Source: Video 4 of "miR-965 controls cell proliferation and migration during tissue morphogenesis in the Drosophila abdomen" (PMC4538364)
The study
The authors film abdominal histoblasts, the small diploid progenitors of the adult abdominal epidermis, in living Drosophila pupae and ask what miR-965 does in them. They compare controls, pupae lacking miR-965, and pupae in which the miR-965 hairpin was put back into the deleted locus (rescue allele).

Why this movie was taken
It is the rescue-allele movie, to be compared with control and mutant movies of the same stage. esg-GAL4 drives UAS-nuclear GFP (green) in the histoblasts; the larger larval epidermal cells around them are not labelled. Single panel. In the first frame, ADHN marks the anterior dorsal histoblast nest (upper) and PDHN the posterior dorsal histoblast nest (lower); A (anterior) is at the top, P (posterior) at the bottom. Animals were collected at 0 h after puparium formation. The printed clock runs from 00:00:00 to 09:50:00 (read as h:min:s), about 10 min per frame over 60 frames. Scale bar 50 µm.

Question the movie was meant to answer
How do the number, size and arrangement of labelled cells in each nest change over these hours, and do cells within a nest behave alike in timing?

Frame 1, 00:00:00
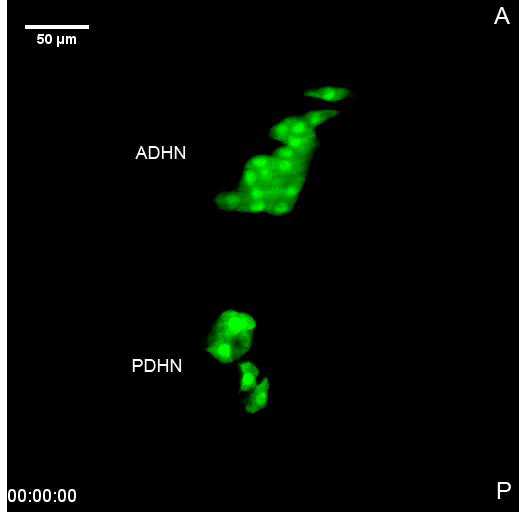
The dorsal histoblasts are waiting as two small nests within a sheet of large, polyploid larval epidermal cells, which are unlabelled here and fill the dark space around them. From other work, these diploid progenitors grow without dividing through larval life and arrest in G2. The ecdysone pulse at puparium formation then induces the Cdc25 phosphatase String, releasing a series of fast divisions with almost no growth between them, so cells multiply while each becomes smaller. Later the cycles slow, and the histoblasts spread and replace the larval cells. miR-965 is reported to restrain *string* and *wingless*; this movie tests whether restoring its hairpin gives normal timing and behaviour.

At clock zero the nests look undivided. The anterior nest shows roughly 15 well-spaced nuclei in large cells, and the posterior nest has only a handful, including two cells set slightly apart. Nearly every resolvable cell has a compact nucleus brighter than its cytoplasm, so the envelopes are probably intact and the cells in interphase. That fits G2 arrest, but GFP alone cannot prove it. The tapered cells at the anterior end probably belong to the same nest, wedged between larval cells, although unlabelled histoblasts could also fill the gap.

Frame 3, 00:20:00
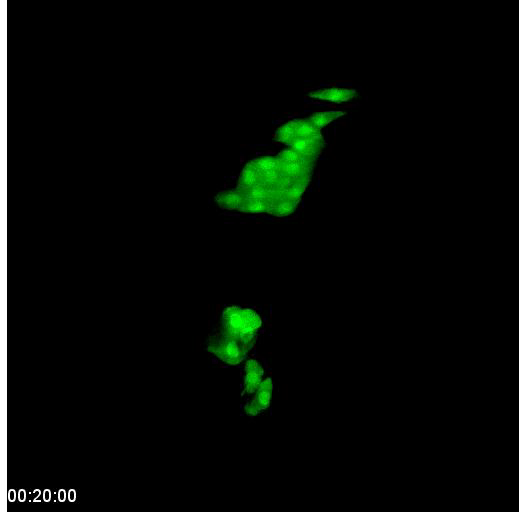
The histoblasts are still in the pre-division pause. In the anterior nest, the same nuclei can be matched one to one with the same neighbours. Each still stands out from its cytoplasm and no sister pairs have appeared, so no cell there has visibly divided or rounded up. That supports the interphase reading and fits the reported G2 arrest. String may already be building up toward mitotic entry, but this reporter cannot show it.

The posterior nest changes shape slightly, mostly in the last ten minutes: its anterior cells bulge into two clearer lobes, one flank dims, and the outlying pair lengthens a little. The cell count has not clearly risen. Because both nests also shift slightly, the surrounding larval epidermis or body wall probably moved or tilted them, partly out of focus. Early rounding in one of the anterior lobes is possible but unproven. Twenty minutes is too short to judge timing or synchrony.

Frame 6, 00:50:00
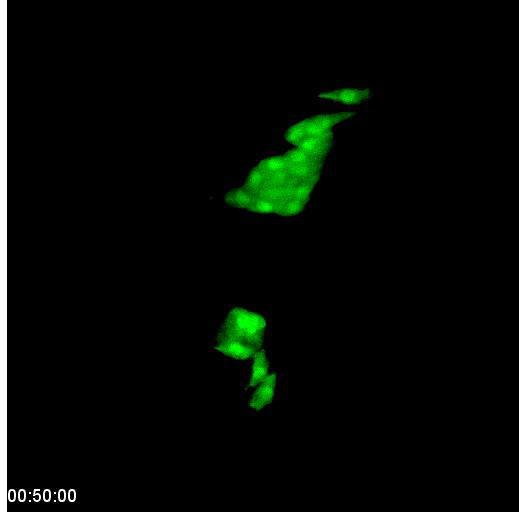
The first anterior histoblasts are probably entering mitosis, while most cells remain in the pre-division pause. In the posterior half of the anterior nest, one nucleus stays distinct until 00:30, then loses its contrast by 00:40-00:50 and leaves an evenly filled patch. Its immediate neighbour, about ten micrometres away, stays as sharp as before, so this is not a general loss of focus; envelope breakdown releasing nuclear GFP explains it better. Other central nuclei soften a little, where slight defocus remains possible. The peripheral nuclei keep their positions and neighbours, and no sister pairs have appeared.

In the posterior nest, the two anterior lobes flatten into a smoother outline without yielding daughters, which weakens the earlier suggestion of mitotic rounding. The outlying pair becomes spindly, each cell drawn out along its length with thin, pointed ends, and its leading cell nearly touches the main cluster. These may be short protrusions between the larval cells, or cells being stretched. The unlabelled larval epidermis probably shifts or tilts and carries the cells, since both nests also drift sideways, by different amounts. The large-scale spreading known from later stages has not begun.

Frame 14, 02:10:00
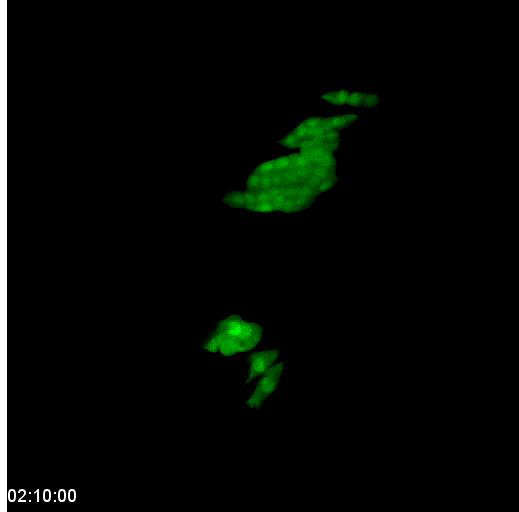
Mitotic entry spreads through the anterior nest, which divides while the posterior nest waits. The isolated cell anterior to the nest shows it best: it shortens and its nucleus blurs by 01:20, then it splits into two lobes by 01:30, and by 02:10 there are at least two nuclei where there was one. In the main nest, nuclei vanish one after another from 01:00, each leaving a rounded, evenly filled cell. By 01:20 contrast is lost almost everywhere and the rim bulges into rounded cells, as expected when the envelope opens and releases nuclear GFP; a nucleus at the posterior edge is still sharp at 01:30. Entry across the nest is therefore staggered by roughly 40-50 minutes. Smaller, more closely packed nuclei reappear by 02:00, while nest area rises only slightly, which fits division with little growth.

The posterior nest lags. Its outlying pair still has one nucleus per cell and keeps its thin, pointed ends, and the main cluster only becomes clearly lobed at 02:10, possibly beginning division. Timing is thus loosely shared within the anterior nest but differs between nests, perhaps through local differences in String accumulation.

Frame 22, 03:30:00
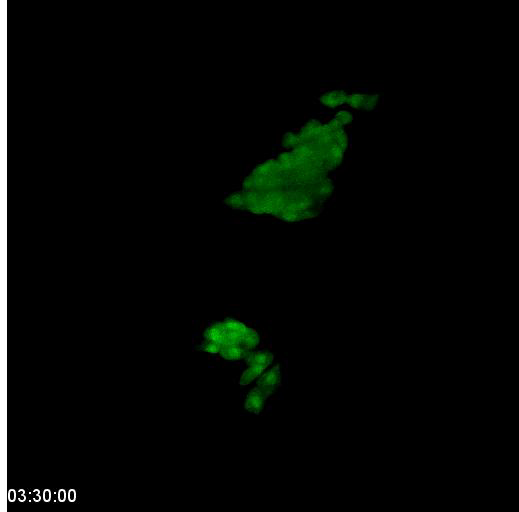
The posterior nest now divides, while the anterior nest finishes a short interphase and enters what appears to be its second mitosis. The posterior outlying pair is the clearest case: both cells shorten by 02:20, and by 02:40 they have become four round, evenly filled cells. The daughters then flatten, and each shows a bright nucleus by 03:30, as expected when rebuilt envelopes re-import the GFP. The main posterior cluster also resolves into more, smaller cells, confirming that its lobing was the start of division.

The anterior nuclei stay sharp until 03:00. By 03:20 contrast is lost across most of the nest and its rim bulges, about two hours after the first such episode. From other work, these early cycles skip G1, using Cyclin E stored in larval life, so this gap probably held mainly S and a brief G2. The isolated anterior pair trails, its cells only thickening at 03:30. Neighbours thus share timing, but the nests remain out of phase.

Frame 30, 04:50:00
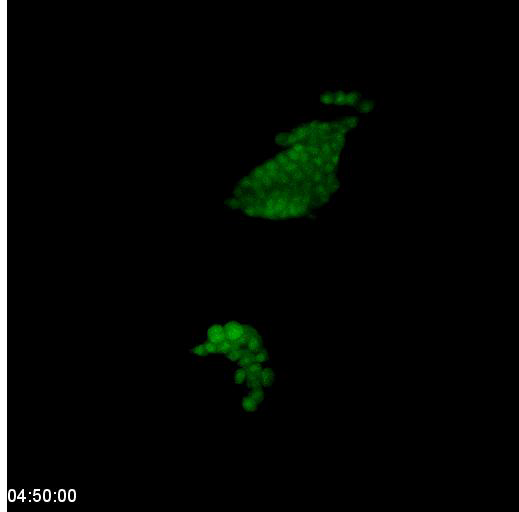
The posterior nest enters its second round of division about an hour behind the anterior nest, which is finishing its own. The anterior isolated pair becomes four small cells by 04:00. In the main anterior nest, many small nuclei become distinct again by 04:50, consistent with rebuilt envelopes re-importing the GFP. They are smaller and denser than before, yet the nest covers much the same area, so these divisions still split existing volume with little growth.

The four posterior outliers keep clear nuclei until about 04:10, then round up and divide between 04:20 and 04:50 into roughly eight cells, the most posterior splitting last. That is again about two hours after their previous division. The main posterior cluster is less uniform: small cells appear along its posterior edge, while two large, round, evenly filled cells at its anterior edge look mitotic but undivided. They may be late in this round, or a whole division behind. Timing within a nest is therefore only loosely shared.

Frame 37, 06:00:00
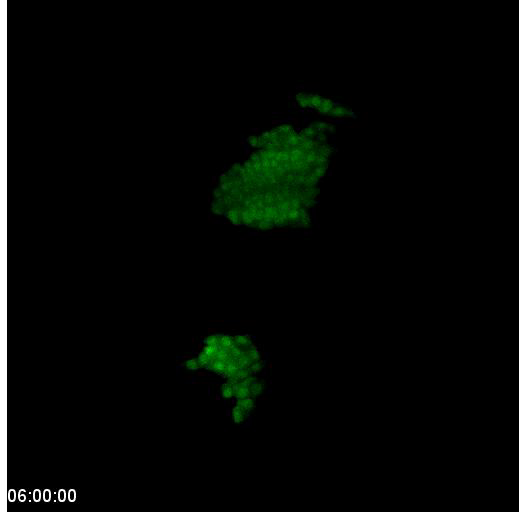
The anterior nest probably goes through its third division round, again about two hours after the last, while the posterior nest finishes its second. In the main anterior nest, distinct nuclei give way to even, blurred GFP between 05:10 and 05:40 and the rim turns knobbly, as when envelopes open. By 06:00 the nest is packed with finer nuclei and only slightly broader, so growth still lags behind division. Individual splits cannot be followed here, and part of the central dimming may be the nest curving out of focus.

In the posterior nest, the two large round cells split by 05:00-05:10 into daughters close to their neighbours' size, which favours cells late in this round over cells a whole division behind. Bright nuclei then return, and the outliers stay at roughly eight, so both look like interphase. The anterior isolated four flatten into a tapered strip without clearly dividing, still trailing their nest. Both nests shift from 05:40, probably carried by the surrounding tissue.

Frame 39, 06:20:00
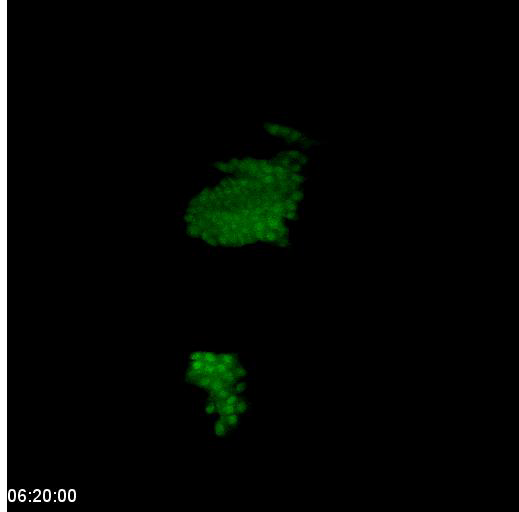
The histoblasts are probably between mitoses while the tissue beneath them moves. In the posterior nest, small bright nuclei become easier to pick out and the outlying group stays at about eight cells, so these cells are still in the interphase that followed their second division, well over an hour on for most of them. In the anterior nest, fine nuclei bead the rim, as expected after a third round, but the crowded centre cannot be counted. Its dark central band evens out by 06:20, which favours curvature out of focus over a cell-cycle change there.

Both nests move posteriorly and to the same side, the anterior one and its outliers furthest, and the anterior nest looks shorter along the body axis. That pattern suggests body-wall contraction or tilting, perhaps as the epidermis loosens from the larval cuticle, rather than histoblast migration. The isolated anterior strip and the posterior nest's projecting cell fade with this shift, so neither gives evidence of division or retraction.

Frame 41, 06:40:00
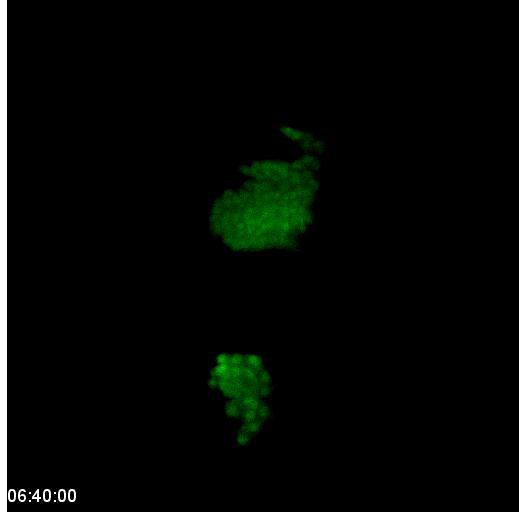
The posterior nest most likely stays in the interphase that followed its second division, about two hours on for most of its cells. Its nuclei lose some contrast with their cytoplasm at 06:20-06:30, especially in the centre, and nuclei at the edges are clearer again by 06:40. No wave of sister pairs appears: the anterior edge still holds three cells and the outlying group about eight. The fading therefore fits tissue moving slightly out of focus better than a nest-wide mitosis. One exception is possible. The single flank cell that had projected from the cluster and faded is replaced at 06:30 by two small bodies, about two hours after it last divided. It may have split on the old two-hour rhythm, or tilting may have brought a neighbour into view.

The anterior nest also loses its fine nuclear beading, but a fourth mitosis would be early, and its fading, smeared rim fits tilting out of focus better. Both nests swing back sideways, reversing the previous shift by roughly 15-20 µm, with only a little further posterior movement, and the anterior nest narrows as its near and far edges move unequally. A back-and-forth swing of both nests together again points to body-wall movement, not histoblast spreading.

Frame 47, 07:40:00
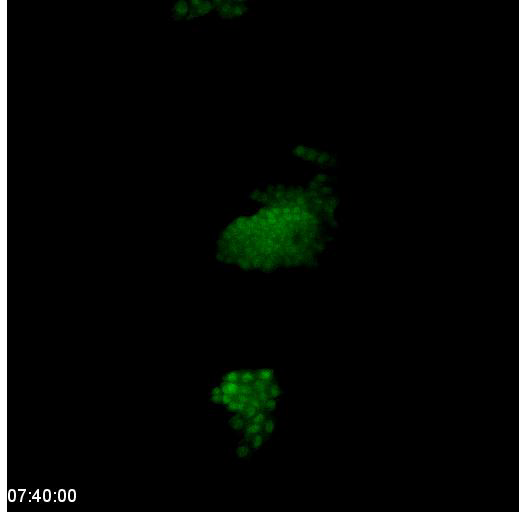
The histoblasts are mostly in interphase, and the posterior nest's cycle now seems longer than two hours. Its three cells along the anterior edge stay three, and its outliers remain at about eight. From about 07:10 their nuclei sharpen inside visible cytoplasm without new sister pairs. For the outliers, almost three hours have passed since the last split. Other work reports that stored Cyclin E runs out by about the third prepupal cycle, as division becomes slower and less synchronous (PMC2672598), so this nest may be reaching that point; String building up more slowly would look the same here.

In the anterior nest, fine nuclei become somewhat clearer by 06:50-07:00, supporting defocus over a fourth mitosis. By 07:40 its anterior part has dimmed beside a sharp boundary, probably because the sheet is creased or at two depths. The isolated strip resolves as three cells and a dim fourth, with no clear division, so it probably falls further behind its nest.

Everything continues to move posteriorly, bringing another labelled group into view at the anterior edge by 07:30, probably the posterior nest of the segment in front. This again supports body-wall movement.

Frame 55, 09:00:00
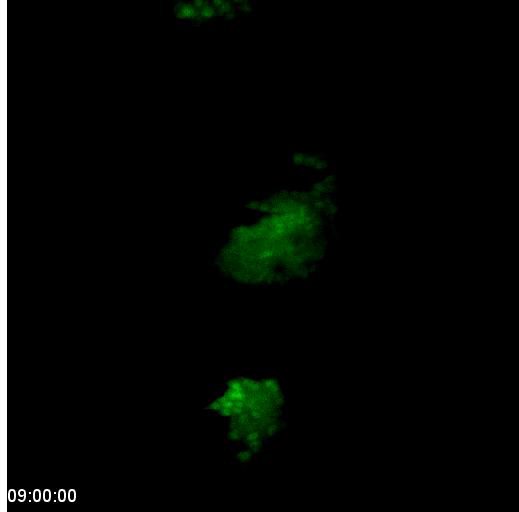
The posterior nest now goes through its third division round, three to four hours after its second, so its cycle has lengthened from about two hours. The three cells along its anterior edge swell and round up from 08:10, and smaller cells replace them by 08:50. Nuclear contrast then fades through the rest of the cluster, as expected when envelopes open. The outliers follow: their nuclei stay distinct until 08:30, and the most posterior cell is two-lobed by 08:50, about four hours after their last split. Dwindling Cyclin E or a slower build-up of String could cause this lengthening, but the reporter cannot show either.

One flank cell draws out a thin point by 08:50, still present at 09:00. Histoblasts are known to extend protrusions when they later invade larval epidermis, but the nest's outlying cells already had thin ends before their first division. The point may therefore be an ordinary short-lived protrusion, or a cell stretched by moving tissue.

The anterior nest's nuclei blur from 08:20 and a dark gap opens near its posterior edge. Dense packing and curvature prevent me from calling a fourth division; the gap might be an enclosed larval cell or a fold. The isolated strip shows no clear division.

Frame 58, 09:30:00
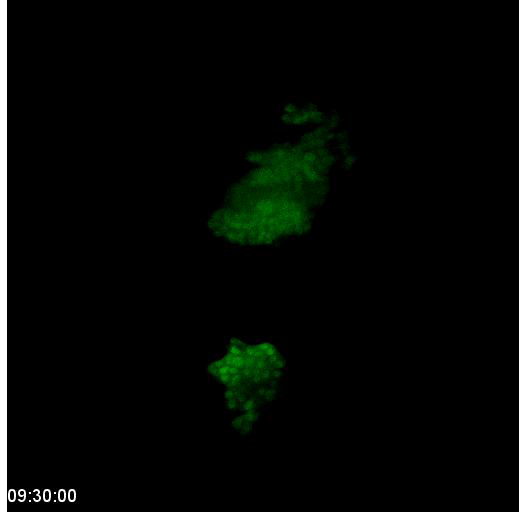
The posterior nest finishes its third division round and returns to interphase. The blurred GFP across its cluster gives way to many small, distinct nuclei by 09:20-09:30, as expected when rebuilt envelopes re-import it. The cells are finer and more numerous, yet the nest has hardly grown, so division still outpaces growth. The most posterior outliers now form a dimmer, lobed clump, probably with new daughters.

The flank cell's point blunts by 09:20, and a small peak stands at the anterior edge by 09:30. Such short-lived points fit tentative protrusions or passive stretching, not sustained invasion of the larval epidermis.

In the anterior nest, the dark gap disappears by 09:20, making a fold or depth change likelier than an enclosed larval cell. Fine nuclei reappear along the posterior rim, but a completed fourth division remains unproven. The isolated strip kinks at 09:10 and lies in two rows at 09:30, so it may finally have divided, unless tilting had hidden one row until now. Both nests now move anteriorly together, fastest in the last ten minutes, and the nest of the segment in front leaves view, so body-wall movement has reversed.

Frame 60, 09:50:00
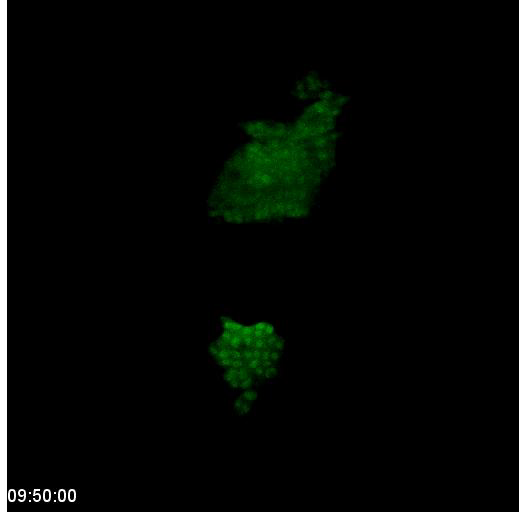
The posterior nest settles into interphase after its third division round. Small, evenly spaced nuclei, roughly thirty or more, now stand out across the cluster, including its former dim centre, as expected once envelopes re-import the GFP. The hindmost outliers resolve into a few small nuclei, supporting their division, while cells ahead of them now abut the main cluster.

The peak at this nest's anterior edge has lasted since 09:30, beside a concave margin where an unlabelled larval cell probably presses in. It may be a protrusion, but the nest is not spreading.

The anterior nest continues forward and lengthens along the body axis, consistent with body-wall relaxation. Its isolated group resolves into perhaps six or more small nuclei, so it has probably divided; the nest's fourth round remains unproven.

Overall, repeated divisions multiplied cells with little growth, in loose synchrony within nests but out of phase between them. Judging rescue requires the control and mutant movies.

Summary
Histoblasts multiply by splitting stored cell volume in rapid divisions. From other work, ecdysone-induced String releases their G2 arrest, and stored Cyclin E lets early cycles skip G1 (PMC2672598). Here the anterior nest (about 15 nuclei) paused for about 40 minutes, then its cells entered mitosis one after another from 00:40 to 01:20. Small nuclei were back by 02:00, and further rounds followed at about 03:10-04:00 and probably 05:10-06:00. The posterior nest, starting from a handful of cells, divided at about 02:00-02:50 and 04:10-05:10. Its third round came only at about 08:10-09:20, after a longer interphase, leaving roughly thirty or more nuclei.

GFP spreading through rounded cells and then returning to nuclei marked many mitoses, although defocus sometimes imitated this. The posterior nest covers only about 1.2-1.3 times its starting area at the end. The anterior nest gained roughly 30-45% by 05:30 and ends at about 1.6-1.8 times, partly because the body wall lengthens then; both rise far less than cell number. Sustained invasion of the larval epidermis did not begin. From 05:40 the body wall carried both nests posteriorly, with a sideways swing, then almost back to their starting level after 09:00.

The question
The movie answers partly. Cell number rises severalfold while cells become much smaller, clearest in the posterior nest (00:00, 06:00, 09:50). Nests stay mostly compact. The posterior outliers grow from two cells to four (02:40) and about eight (04:50), and some end up abutting the main cluster.

Timing within a nest is loosely shared: most anterior cells lose nuclear contrast within about 40-50 minutes of each other in the first round, but two posterior cells finish their second division late (04:50-05:10) and the anterior isolated group trails. Crowding and defocus prevent anterior counts after about 06:00 and leave a fourth round unproven.

In the control movie the posterior nest also lags, and cells at the edges of its anterior nest divide well after the centre, so neither feature here is abnormal in itself. The control's central anterior cells divide roughly every three hours, slower than the two hours here. The mutant movie also shows two large nuclei that never divide; none appear here. One animal of each genotype cannot show that timing was restored.

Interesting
1. The isolated anterior cells, after dividing by 01:30 and 04:00, showed no clear division again until about 09:10-09:30, while their nest probably completed a third round. They may differ in String or in contact with neighbours. Lack of neighbours alone is a weak explanation, because an isolated cell in the mutant movie keeps dividing about every three hours. The early lag is clear; the later one is only probable, since the strip was dim and tilted from 06:10. Test: ablate neighbours in controls and image a FUCCI reporter.

2. The posterior nest's third cycle lasted three to four hours after a two-hour cycle. That fits the reported depletion of Cyclin E by the third prepupal cycle, when divisions become slower and less synchronous (PMC2672598), but String could also be limiting. I am moderately sure of the lengthening, from one animal. Test: tagged String and Cyclin E with a histone marker, plus *string* or *cycE* overexpression.

3. The nests shifted posteriorly by roughly 40-50 µm, unequally, then returned. Muscle contraction or loosening from the cuticle may strain the nests and cause the brief points on posterior cells at 08:50-09:50. The outlying cells already had thin ends before 02:10, however, so protrusion without strain is also possible. Tissue movement is likely, its cause a guess. Test: label larval membranes and muscle, silence muscle, and look for actin in the points.

